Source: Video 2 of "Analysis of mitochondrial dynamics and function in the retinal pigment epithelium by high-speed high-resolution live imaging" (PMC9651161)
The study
The authors use fast, high-resolution live imaging to examine mitochondrial shape, dynamics and function in the retinal pigment epithelium (RPE), in primary pig RPE cultures and in mouse RPE flatmounts, and test how culture and imaging conditions affect what can be seen.

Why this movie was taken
It is one of a pair comparing acquisition speeds (about 2 s versus about 15 s between frames, each for 2 min); this is the 15 s one. The cells are a living, polarized monolayer of primary porcine RPE, with no drug or genetic treatment stated. Mitochondria are labelled with the dye Mitotracker Deep Red (red). Single panel, high magnification, spinning disk confocal with a super-resolution module (about 120–140 nm in x-y), at 37°C. Whether frames are single planes or projections is not stated. There are 9 frames; the printed clock runs from 0 to 120 s. Scale bar 1 µm.

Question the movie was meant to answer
What mitochondrial movements, and what joining or splitting of mitochondria, if any, can be followed at this frame interval?

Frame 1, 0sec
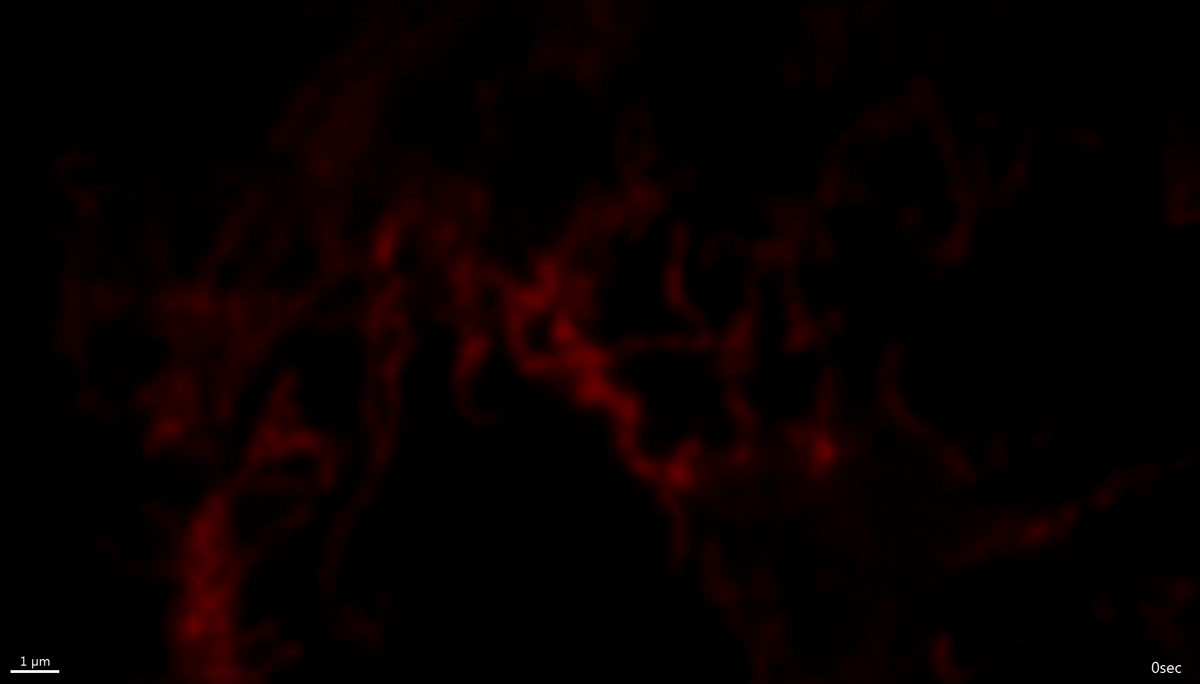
The retinal pigment epithelium is a polarized monolayer that supports the photoreceptors, recycling visual pigment, digesting shed outer segments and moving ions and nutrients. Its cells rely heavily on mitochondrial oxidation, with fatty acids from digested outer segments as one fuel. In other cells, motors carry mitochondria along the cytoskeleton, mitofusins and OPA1 fuse them, and DRP1 constricts and divides them, which mixes their contents and isolates damaged parts. Mitotracker Deep Red enters mitochondria largely through their membrane potential, so staining suggests they were energized when loaded, though it is not a calibrated reading now. The test is which movements, joinings and splittings can be followed at 15 s sampling.

At the start, these mitochondria are mostly elongated and branched rather than broken into round fragments, which argues against widespread fragmentation. A thick, winding stretch bends around a small loop, and a thin side arm runs from it toward the foot of a curved tubule. Other tubules crowd into a dense bundle, probably aligned along the cytoskeleton. The large unlabelled areas may be nucleus, pigment granules or cytoplasm outside the focal plane. Apparent junctions could be true continuity or simple overlap; only coordinated movement or separation in later frames can help distinguish them.

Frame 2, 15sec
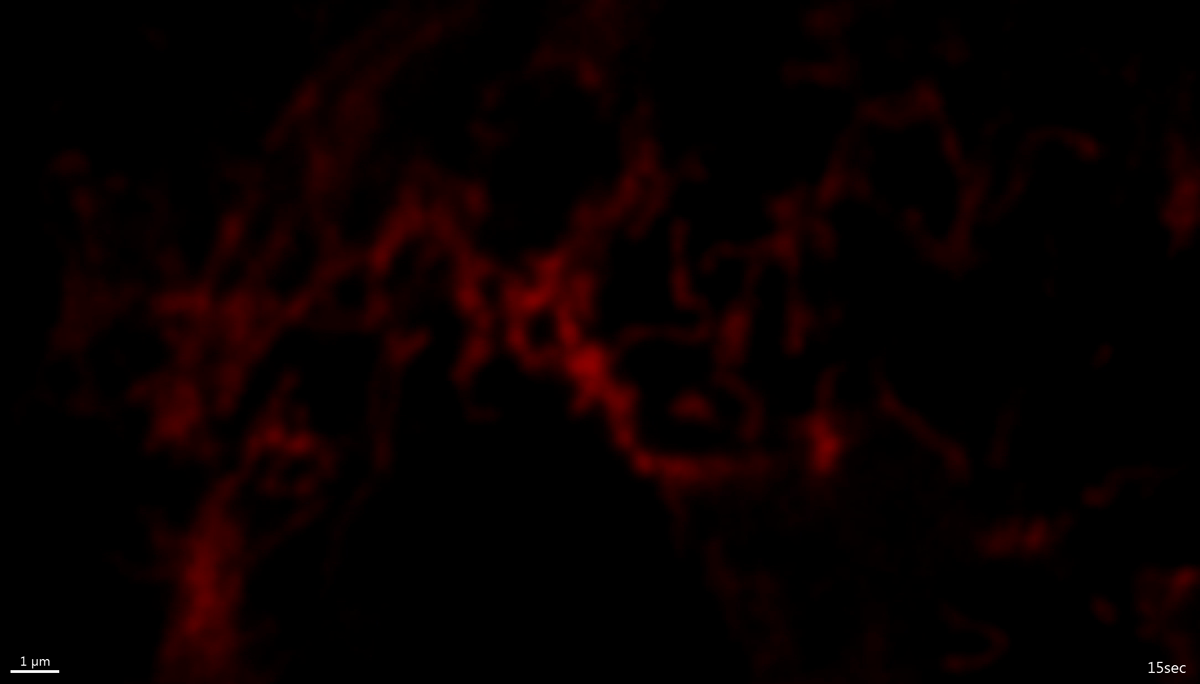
The mitochondrial network is being remodelled locally while its main framework holds. The small loop and thick winding stretch persist, but the lower end of that stretch now runs sideways as a longer band, and a short stub projects from its flank. Motor pulling or cytoskeletal movement probably bends and extends these tubules.

A compact body now sits about 0.8 µm from where a small upturned tip had been. The tip may have pinched off and moved, which would need only modest motor speed, but the body could equally have entered from another depth, and no constriction was caught. The thin side arm bows and runs into the foot of the curved tubule through a rounded bend, still joined to it as at the start, which fits continuity without proving it. The long streak farther right was already dim at one point and now looks interrupted there, yet many faint tubules elsewhere sharpened together, suggesting a focus shift, so I would not call that gap fission.

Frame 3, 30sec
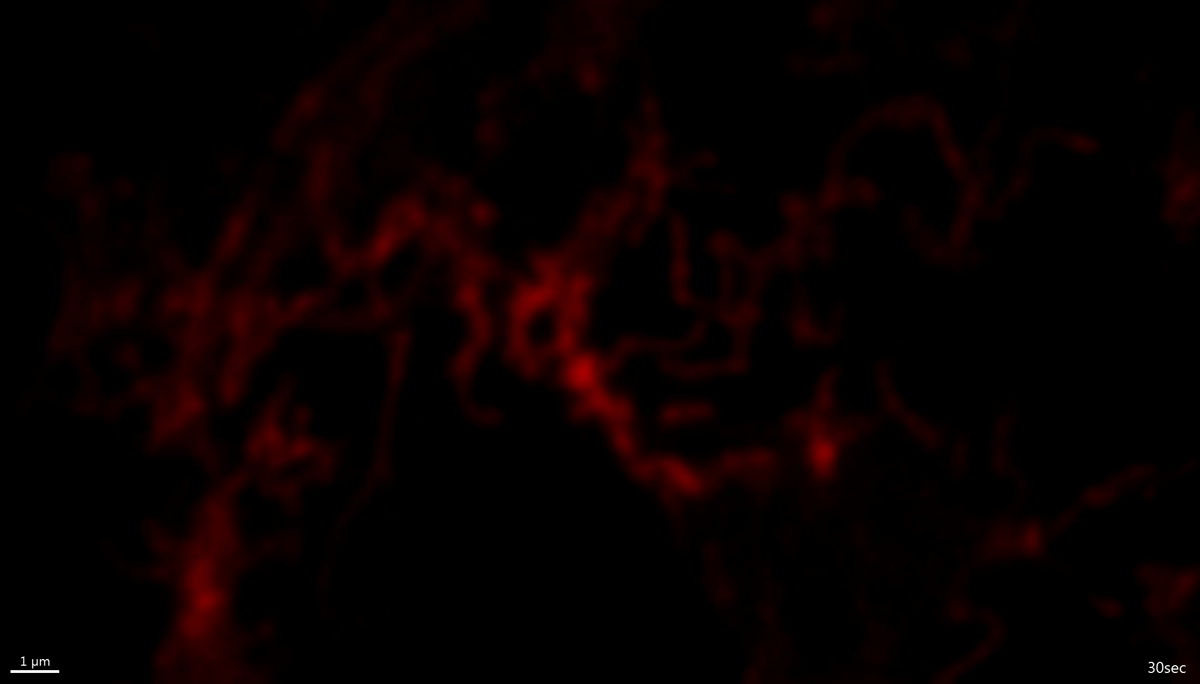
The thin tubules beside the thick stretch are being rearranged much faster than the framework, whose small loop narrows only modestly. The side arm now ends in a free, upturned tip beside the foot of the curved tubule, which instead leads toward a junction with its neighbour on the far side. This weakens my earlier case for continuity: the arm and tubule may have divided and exchanged partners, or they only overlapped and slid apart. No constriction was caught.

That neighbour has lost its local swelling and downward-curving tail, and a thin limb now runs back beneath the side arm. If this is the same tail, it swung by up to about 2 µm, within reach of motor pulling, while the swelling probably spread along the tubule.

A hooked process that has stood out from the neighbour's upper end since the start now carries a bulb at its tip, and a new thin strand about 1.5 µm long drops from it to the junction, closing a narrow mesh. Fusion, crossing or a strand coming into focus would all fit. The compact body has stretched into a short rod but remains separate.

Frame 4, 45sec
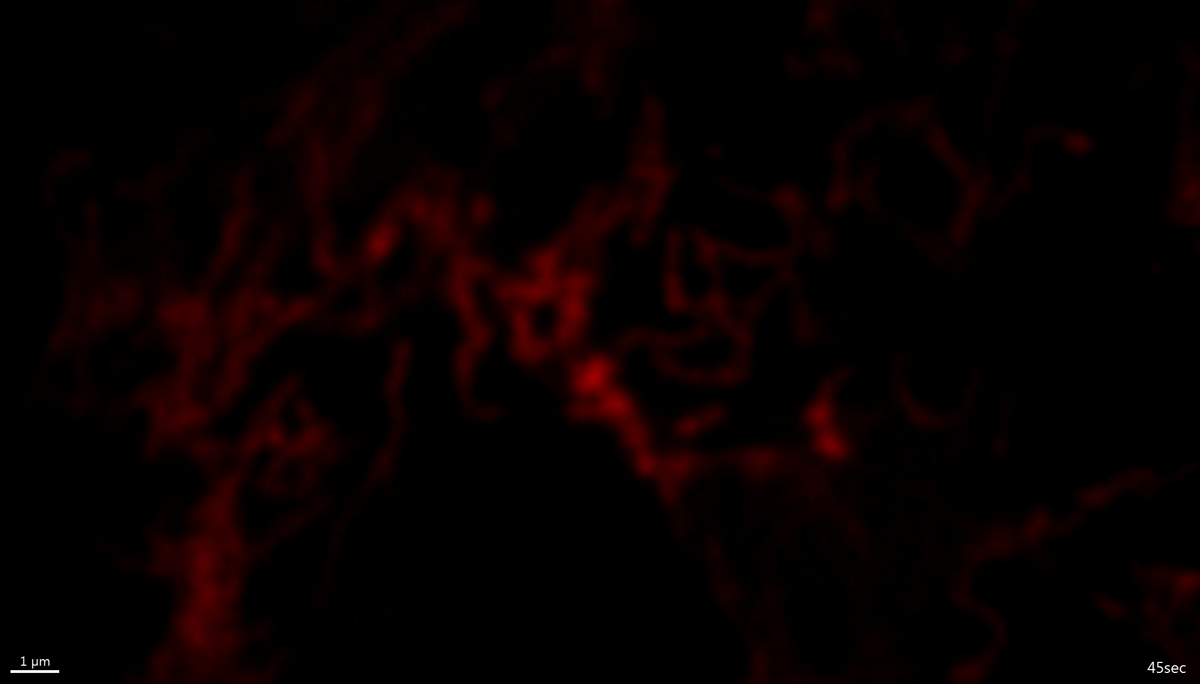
The thin tubules are now making more contacts and enlarging closed meshes beside the thick stretch. The limb below the side arm has curled its free end up against the arm, and the arm has lost its upturned tip and reaches toward the junction at the foot of the curved tubule, enclosing a gap about 1–2 µm wide. This is a good candidate for fusion, but touching or crossing tubules would look the same.

The narrow mesh that closed at 30 s has opened wide. Its bulb-tipped upper arm, the former hooked process, keeps much the same length, but the fork where it meets the neighbouring tubule has shifted by about 0.7 µm toward the next branch. A branch point sliding under cytoskeletal pull, or two overlapping tubules peeling apart, could do this.

The small loop keeps its shape, but its link to the thick stretch has narrowed to a dim gap, a possible division or a bend out of focus. The short rod tilts without joining anything, and the sideways band has thinned and straightened.

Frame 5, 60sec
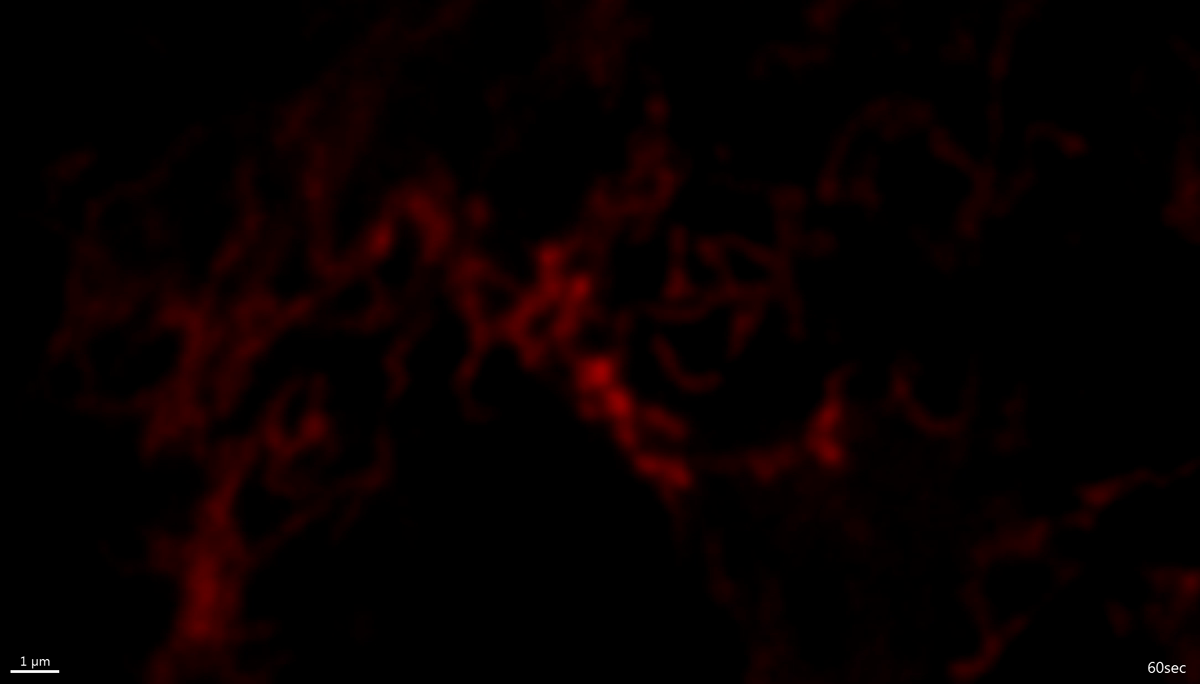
The thin network is now coming apart where it had just closed, so its contacts turn over within about 15 s. The limb beneath the side arm has become a free crescent: one end has left the arm, and a gap of about 0.5 µm separates the other from a short tail still hanging from the junction. That paired tail and new end make this a good division candidate, probably by DRP1 if real, though a dip out of focus could hide a link. It also weakens my fusion call at 45 s, because the limb and arm probably only touched.

Beside the large unlabelled area across the framework, a long tubule whose thin lower limb had hung free for about 3 µm since the start has lost most of that limb. Its remaining end bends to meet a rod from the dense bundle, leaving a spur, while a gap of about 0.4 µm opens higher up. This looks like an exchange of partners, but tilting in depth could mimic both steps.

The short rod has swung round and moved about 0.6 µm to lie beside the thick stretch, with only a shallow dip between them, so it is docking at most. The small loop has narrowed to a slit less than half its former area, suggesting that forces also reach the thicker framework.

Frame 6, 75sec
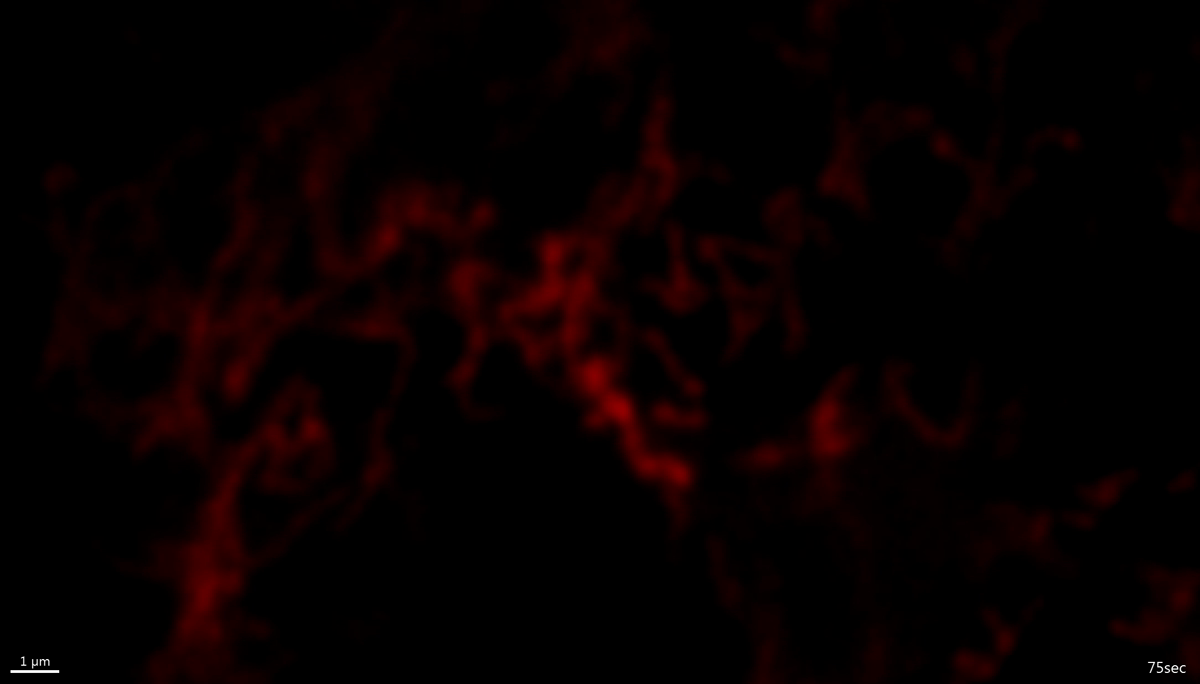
The network beside the thick stretch is now mostly loosening, and free mitochondria keep moving without joining. The sideways band, which had thinned over the last two frames, now has a gap of about 0.6 µm beside the thick stretch, with a remnant on each side. Gradual thinning before separation suits stretching followed by division, probably by DRP1, but a middle section dipping out of focus is not excluded.

The side arm has parted from its base and collapsed into a compact swelling at the foot of the curved tubule, which has about doubled in area, and a gap separates both from the neighbour's mesh, so that contact probably was not stable fusion. The crescent has straightened into a separate rod with a swollen tip, which supports its independence. The short rod has drawn slightly away from the thick stretch, so its docking was transient.

The small loop has reopened, and one strand again runs into the thick stretch. This weakens the possible division at 45 s; the link probably bent out of focus, though division and rejoining remain possible. Across the framework, the kinked tubule has regained a thin link over the gap seen at 60 s, so that gap need not have been a division.

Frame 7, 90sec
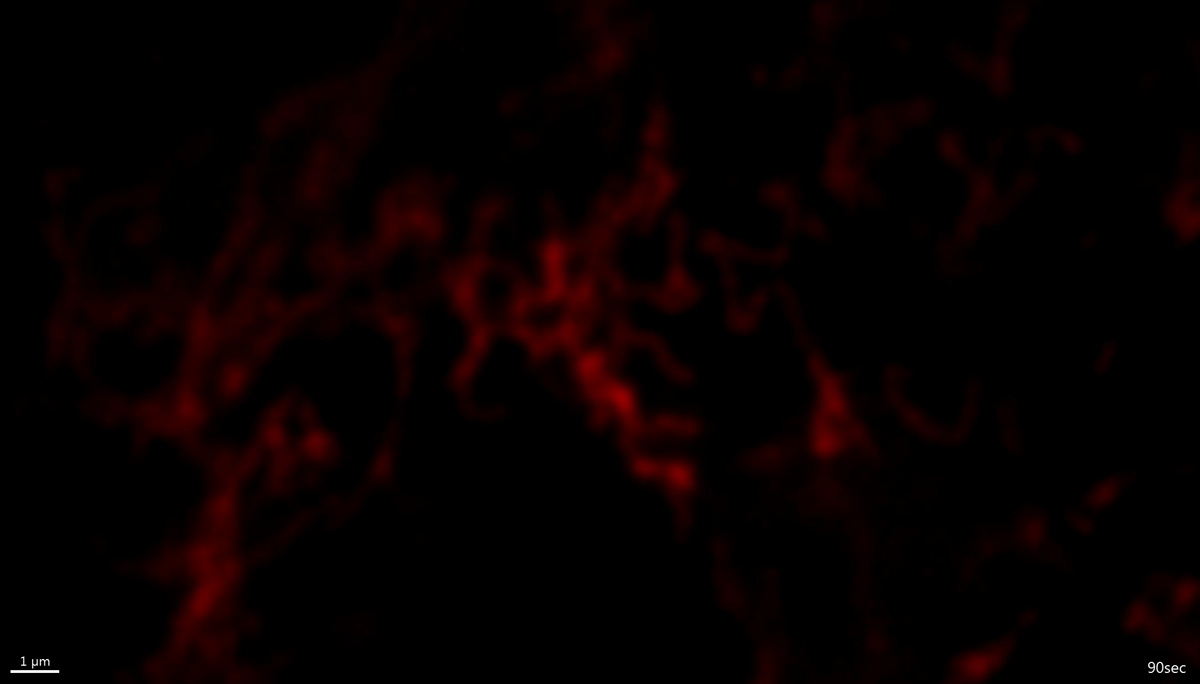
The network has swung back toward contact, with several loose ends meeting neighbours within one interval. The strand that hung from the neighbour's mesh now runs about 2 µm down into the swollen mitochondrion at the far end of the former sideways band, while its upper end has a slight gap from the mesh. It has apparently exchanged partners, and because it is one thin, continuous line, this is the best fusion candidate so far. A tether drawn out by a motor, or a tubule shifting in depth, could look the same.

The rod derived from the crescent now reaches the flank of the thick stretch, the short rod abuts it lower down, and the swelling from the side arm sends a thin limb back to it. These could be brief "kiss-and-run" fusions, known from other cells, or only touching, as earlier contacts here proved. My remark at 75 s that free mitochondria move without joining may therefore describe only a pause. The small loop stays open and the thick framework holds.

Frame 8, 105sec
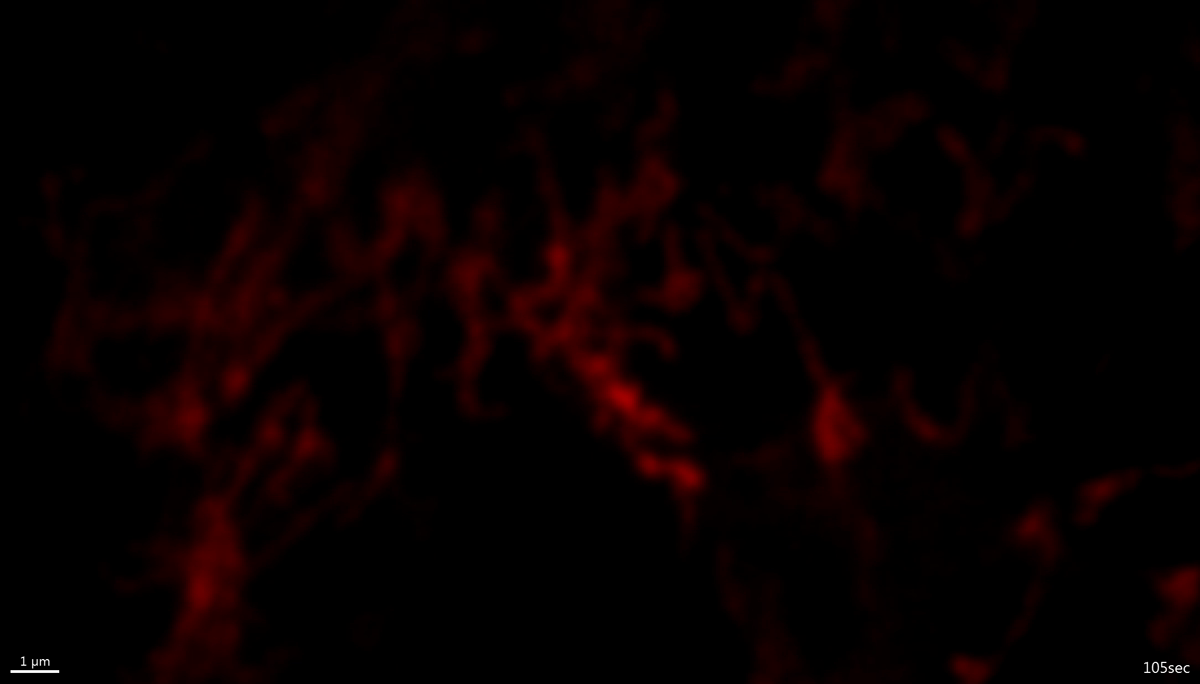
Thin tubules are now being drawn out of thicker mitochondria while several contacts from the last interval diverge. A narrow process at the upper end of the thick stretch, only a short stub at 90 s, has lengthened by about 1.5 µm, and the bulky end it springs from has shortened. That suits a motor pulling membrane into a tube at roughly 0.1 µm/s; KIF5B draws out such tubules along microtubules in other cells [PMC7478960]. On the far lower side, a mitochondrion's pointed, bead-tipped extension now reaches across about 1 µm to a brighter body, forming a second thin bridge, though a focus change could have revealed part of either.

The strand into the swollen mitochondrion persists, and its upper end now runs into the folded lower limb of the mesh while staying dimly set off from the upper arm it had hung from. That supports an exchange of partners, and persistence modestly favours continuity. The rod from the crescent keeps its contact but has shortened and hooked, while the short rod has swung to lie in line with the thick stretch, possibly fusing or merely overlapping. The swelling from the side arm has nearly lost its linking limb, so that contact was probably brief. The small loop has changed shape but keeps its opening.

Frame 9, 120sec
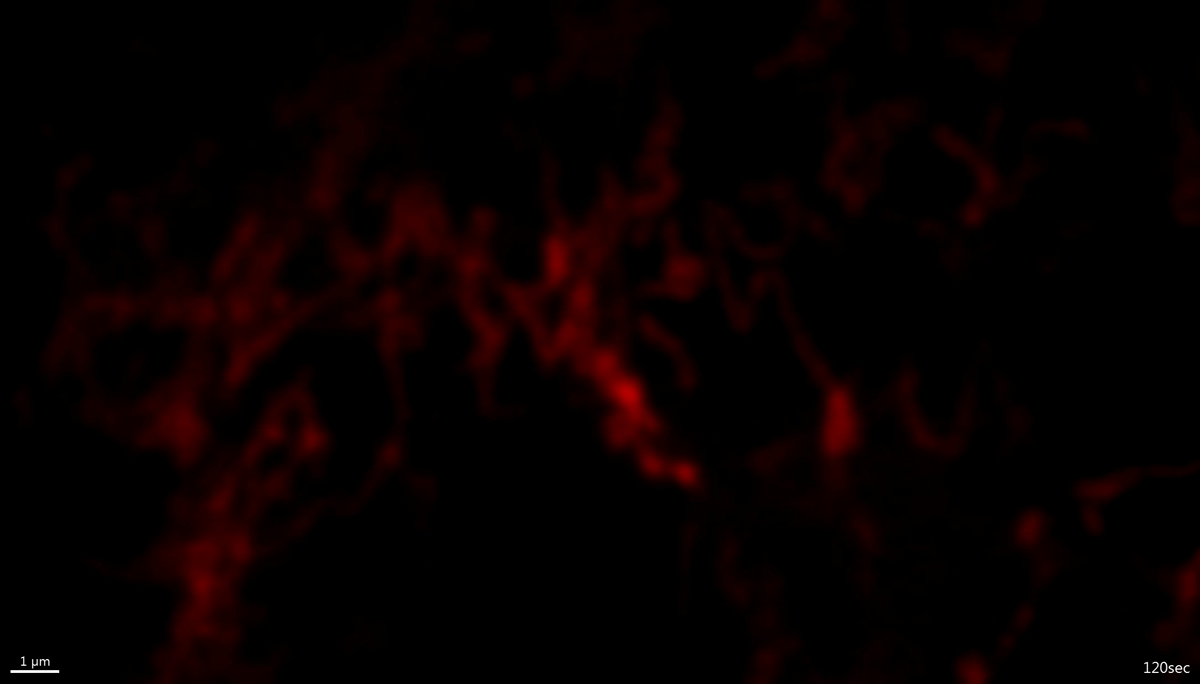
The network ends as it began, a lasting thick framework with thin tubules whose contacts often fail to hold. The rod derived from the crescent has let go of the thick stretch and lies straightened beside it across a narrow gap, so a contact seen since 90 s was probably touching or a brief kiss-and-run fusion. The process drawn from the upper end is about 0.4 µm shorter and dimmer while its bulky base has lengthened, which suits membrane slackening back, though a focus shift could also dim it.

The short rod, last seen as a prong in line with the thick stretch, now shows only as a stubby end with no dip at its base, so its material may have merged with the framework; overlap would look the same. The bulge on the opposite flank has grown.

The strand into the swollen mitochondrion has held for three frames and runs into the mesh, a durable fusion candidate. Across the framework, the kinked tubule and the rod from the bundle, which first met at 60 s, again form one line. The far lower bridge has become beaded, with dim necks between swellings: constriction without complete separation, as in pearling known elsewhere [PMC13627768].

Sampling at 15 s therefore shows movement and contact turnover, but leaves the joining and splitting steps themselves unresolved.

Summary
RPE mitochondria help fuel a cell layer that supports photoreceptors. Here they form a thick, winding framework with thin side tubules that are remodelled within seconds. Mitotracker staining and mostly elongated shapes suggest energized, unfragmented mitochondria, without measuring potential in each frame.

At 0–30 s the framework held while the side arm and its neighbours rearranged, a sideways band formed, and a strand from a hooked process closed a narrow mesh that widened at 45 s. By 60 s a crescent had separated from the tubules, and across the framework a long tubule lost its free lower limb and bent to meet a rod from the dense bundle. The band thinned from 45 s and was interrupted at 75 s. At 90 s several loose ends met neighbours, and a thin strand reached a swollen mitochondrion, persisting to 120 s. The crescent-derived rod contacted the thick stretch at 90–105 s, then stood clear. The small loop narrowed to less than half its area at 60 s, reopened by 75 s and ended more V-shaped.

Motors and cytoskeletal forces probably drive this movement, while fusion and division proteins may contribute; none were imaged.

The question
The movie answers this partly. Bending, extension, shortening and displacements of about 0.5–2 µm can be followed between frames, though fast ones require assuming that a tubule keeps its identity. The short rod beside the thick stretch at 60 s, slightly apart at 75 s, abutting at 90 s and apparently absorbed by 120 s shows repeated contact that may have ended in fusion.

Joining and splitting remain candidates. The best fusion candidates are the strand present at 90, 105 and 120 s, the short rod, and the kinked tubule meeting the bundle's rod from 60 s, with a weak point at 75 s. The best division candidates are the crescent's release (45–60 s) and the band's thinning and gap (45–75 s). Dim necks are visible, as on the beaded lower bridge at 120 s, but no frame shows scission or membrane merger, and overlap or depth changes could mimic both. In the paired movie at about 2 s, a thin strand between two bright mitochondria fades and returns within several seconds, so a gap in one 15 s frame need not be a division. The 15 s interval gives no reliable event rates.

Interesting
The thin strand at 90–120 s may be a tube drawn between the swollen mitochondrion and the mesh, like the KIF5B-driven tubulation known in other cells [PMC7478960], or a fusion bridge. Its upper end appears to switch from the mesh's upper arm to its folded lower limb. I am moderately sure the strand is real, but unsure of its origin. Volumetric imaging every 1–2 s, KIF5B depletion and matrix photoactivation would test tube-pulling and continuity.

A separate tubule, obliquely curved at 0–30 s, becomes a U about 1.3–1.6 µm wide by 45 s and keeps that shape to 120 s. It may wrap around an unlabelled organelle, perhaps a pigment granule, or be bent by cytoskeletal forces. The shape is fairly clear, but the cause is a guess. Granule, lysosome and microtubule co-imaging would help.

The foot of the curved tubule grows into a compact swelling, from about 0.2 µm² at 60 s to nearly 0.6 µm² at 120 s, starting as the side arm disappears, while the thick framework moves less. This could reflect retraction of the arm into it, local swelling, or tilting into depth; my confidence is low to moderate. Three-dimensional volume measurements, a ratiometric potential probe and microtubule disruption could separate these possibilities.

